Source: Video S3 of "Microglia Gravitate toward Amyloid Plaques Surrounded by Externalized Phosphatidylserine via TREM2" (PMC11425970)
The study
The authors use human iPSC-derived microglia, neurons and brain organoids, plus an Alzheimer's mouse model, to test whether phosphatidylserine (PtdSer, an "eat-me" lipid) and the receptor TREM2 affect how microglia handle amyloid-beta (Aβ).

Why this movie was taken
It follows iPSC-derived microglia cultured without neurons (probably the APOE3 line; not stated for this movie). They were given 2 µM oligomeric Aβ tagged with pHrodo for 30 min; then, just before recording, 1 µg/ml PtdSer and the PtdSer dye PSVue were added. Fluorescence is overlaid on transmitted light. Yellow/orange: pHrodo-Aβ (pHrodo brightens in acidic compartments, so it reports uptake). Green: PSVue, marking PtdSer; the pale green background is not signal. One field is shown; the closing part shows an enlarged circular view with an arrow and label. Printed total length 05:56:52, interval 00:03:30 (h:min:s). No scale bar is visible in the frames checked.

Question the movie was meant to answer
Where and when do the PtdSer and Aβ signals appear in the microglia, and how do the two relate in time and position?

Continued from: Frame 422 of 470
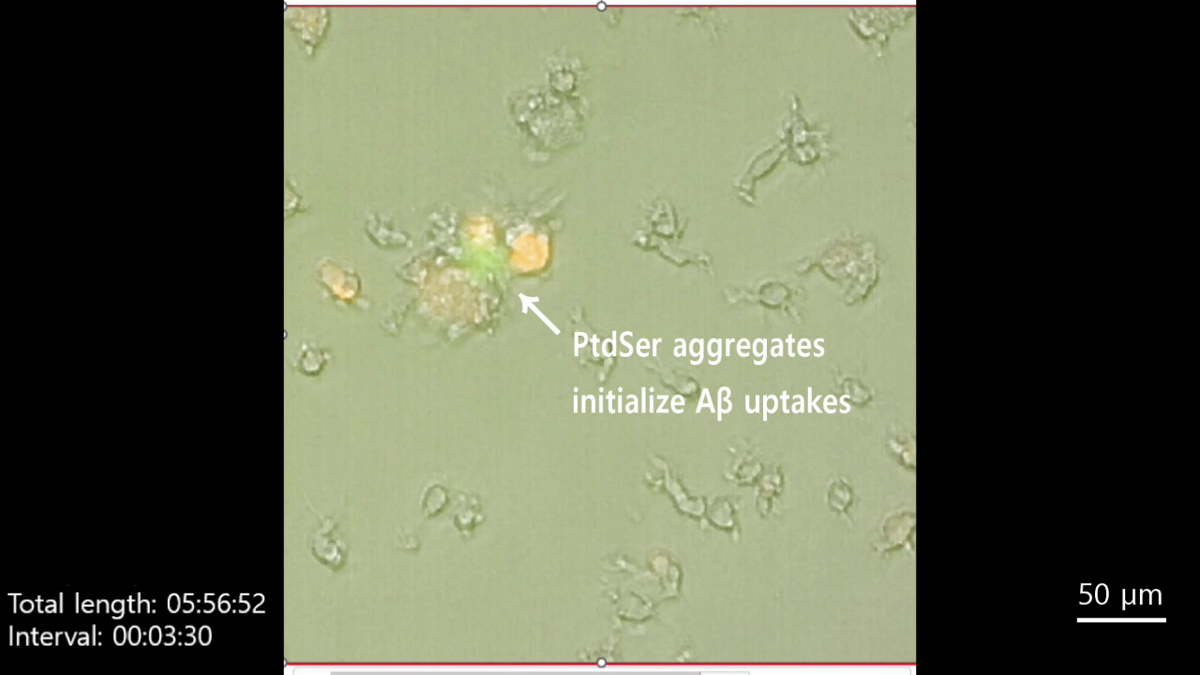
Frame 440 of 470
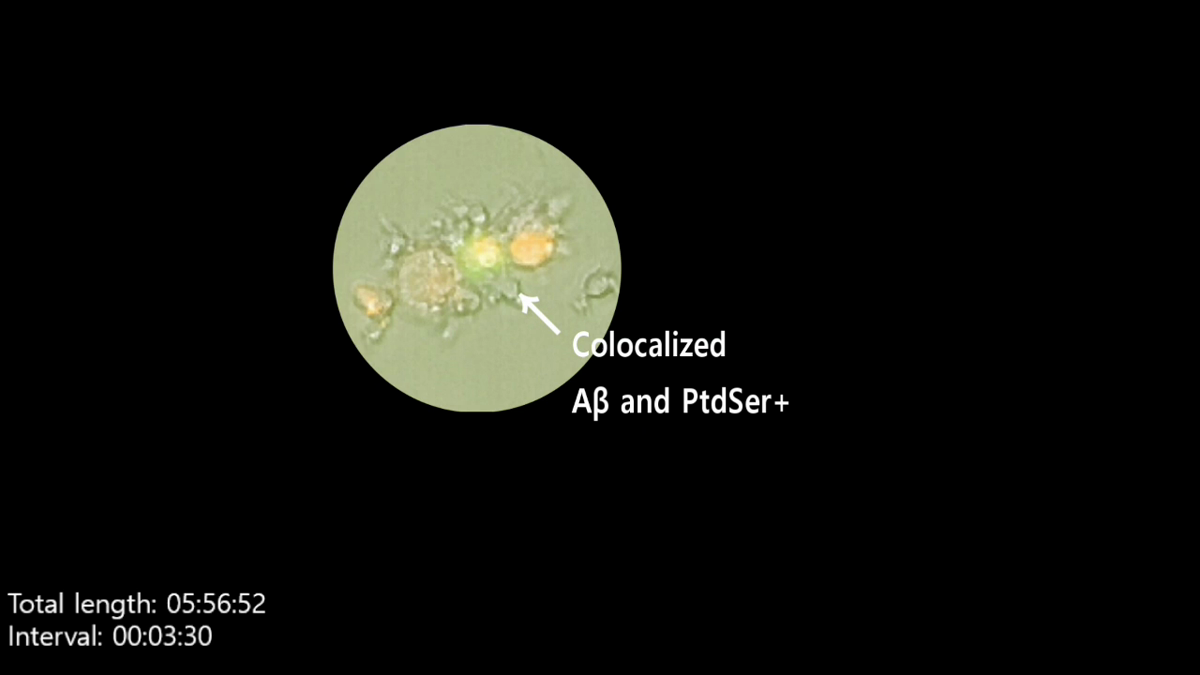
Acidified Aβ and PtdSer overlap again in the core, so the separation I described last was temporary. In one rearrangement, the rounded pHrodo-Aβ body and the PSVue patch beside it give way to a mixed spot about 20 µm wide, with PSVue extending around it as a halo. An Aβ-loaded microglial cell covered or partly wrapped by lipid would look like this, and so would one engulfing it or lying above or below it. The authors call this colocalisation, which holds at the scale of a cell but does not show a shared lysosome. The picture is then held and cropped, so it cannot show how long the overlap lasts.

The intensely Aβ-positive neighbour and the large granular cell keep their places on either side of the core. The outlying Aβ-positive cell has come within about 65–70 µm of the core and nearly touches the granular cell, still without visible PSVue. Loaded microglia thus keep gathering here, but their Aβ had acidified before this overlap, which therefore cannot show that PtdSer started its uptake.

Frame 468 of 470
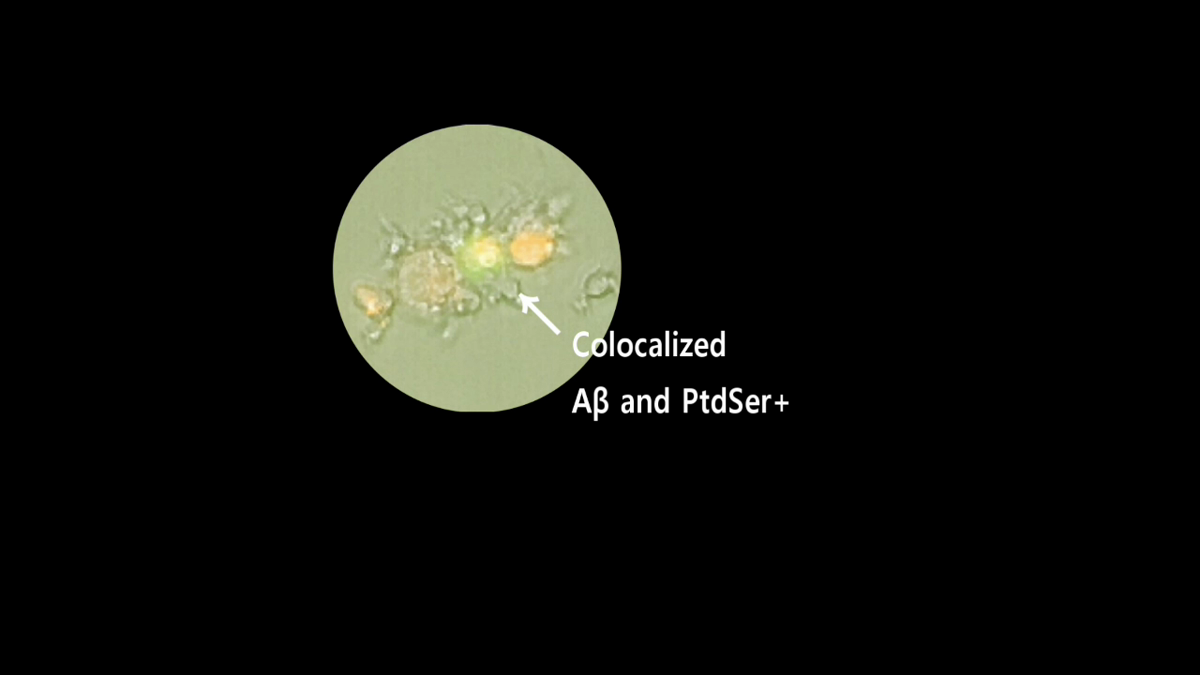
The microglia show no further change: every cell outline, the mixed PSVue and pHrodo-Aβ spot and the Aβ-loaded cells on either side of it are identical, so this is the same held picture and says nothing about whether the overlap lasts.

Taken as a whole, the movie shows PtdSer-rich material becoming visible first, microglia gathering and remodelling around it, and acidified Aβ then appearing beside it and overlapping it on and off. That order fits the authors' idea that PtdSer aggregates promote Aβ uptake, perhaps by holding microglia and Aβ together. It does not prove it: pHrodo reports acidification, which lags behind entry, Aβ was given before PtdSer, and several cells acidified Aβ with no visible PSVue. In the paper's Video S2, microglia without added PtdSer also cluster and brighten strongly with pHrodo-Aβ, somewhat less by the end than those given PtdSer (about 2.8% against 4.2% of one field each). Added PtdSer is therefore not required; at most it enhances or localises uptake. Replicate fields, TREM2 blockade and optical sections with a lysosome marker would test this enhancement and a shared compartment.

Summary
Microglia bind oligomeric Aβ, internalise it and acidify it on the way to lysosomes, which brightens pHrodo; oligomeric Aβ and PtdSer are both reported ligands of TREM2 (PMC9206387). Early on (frames 8–144, a held starting picture) neither reporter stood out. One PtdSer-rich patch about 40–70 µm across was visible by frame 170, visited by motile microglia. It then shifted about 50 µm in all while the field stayed still (178–216), so cells probably dragged it. A pHrodo-Aβ spot appeared in a nearby cell by 190 and brightened as that cell touched the patch (193–198); fainter tint showed in distant cells by 216. From 254 to 376 the flanking cell's Aβ signal grew, and PSVue condensed from about 40 to 25 µm wide with only a modest loss of total signal. Intensely Aβ-positive cells then converged, and the signals overlapped at 396–410, separated at 422 and overlapped again at 440. The end is a held, cropped picture.

The printed length is nearly 6 h at 3.5 min intervals, about 102 steps, but only 38 distinct pictures are shown. If these span the run evenly, each step is about 10 min, placing PSVue near 20 min, the first pHrodo spot near 70 min and overlap after 5 h; these times are estimates, not read from a clock.

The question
Partly answered. PSVue becomes visible first, in a single patch touched by microglia (frame 170), and pHrodo-Aβ follows beside it (a spot at 190, sustained growth from 254). Later they mainly adjoin (376) and overlap intermittently at the scale of a cell (396–410, 440, held at 468). This supports PtdSer before visible Aβ acidification, with partial spatial association. It does not show that PtdSer aggregates initiate uptake: Aβ was given first, pHrodo lags behind entry, other cells brightened without visible PSVue (254, 273, 376), and in Video S2 microglia without added PtdSer also cluster and acidify Aβ. Nor can it show whether the two share a compartment, or whether the PtdSer was added lipid or exposed by cells. Video S4 bears on the first point: its three-dimensional rendering labels PtdSer engulfed first, then Aβ with it in one microglial cell.

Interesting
Several microglia surround the PtdSer core and no labelled piece is clearly carried away. Total PSVue holds nearly steady while the core condenses, then is about a quarter lower from 396 onward. Phagocytes, including microglia facing large Aβ deposits, can digest objects in sealed, acidified contacts outside the cell (PMC12997214), and that could happen here. This is speculative (low confidence), since bleaching or overlying cells would also lower PSVue; confocal imaging of lysosome exocytosis and pH at the contact would test it.

Aβ acidification is very uneven: at frame 376 a few cells are intense while most are dark. Microglial states could differ in uptake or lysosomal acidity. The unevenness is clear, its cause unknown; pairing pHrodo-Aβ with a pH-insensitive Aβ tag and a lysosome marker would separate the two.

Large granular cells, about 45 µm across, carry faint, dispersed pHrodo, whereas small compact cells hold intense, concentrated signal. The large cells might be foamy, fused or overloaded with undegraded material (moderate confidence in the difference, low in its meaning). Nuclear and neutral-lipid staining with single-cell tracking would distinguish these.

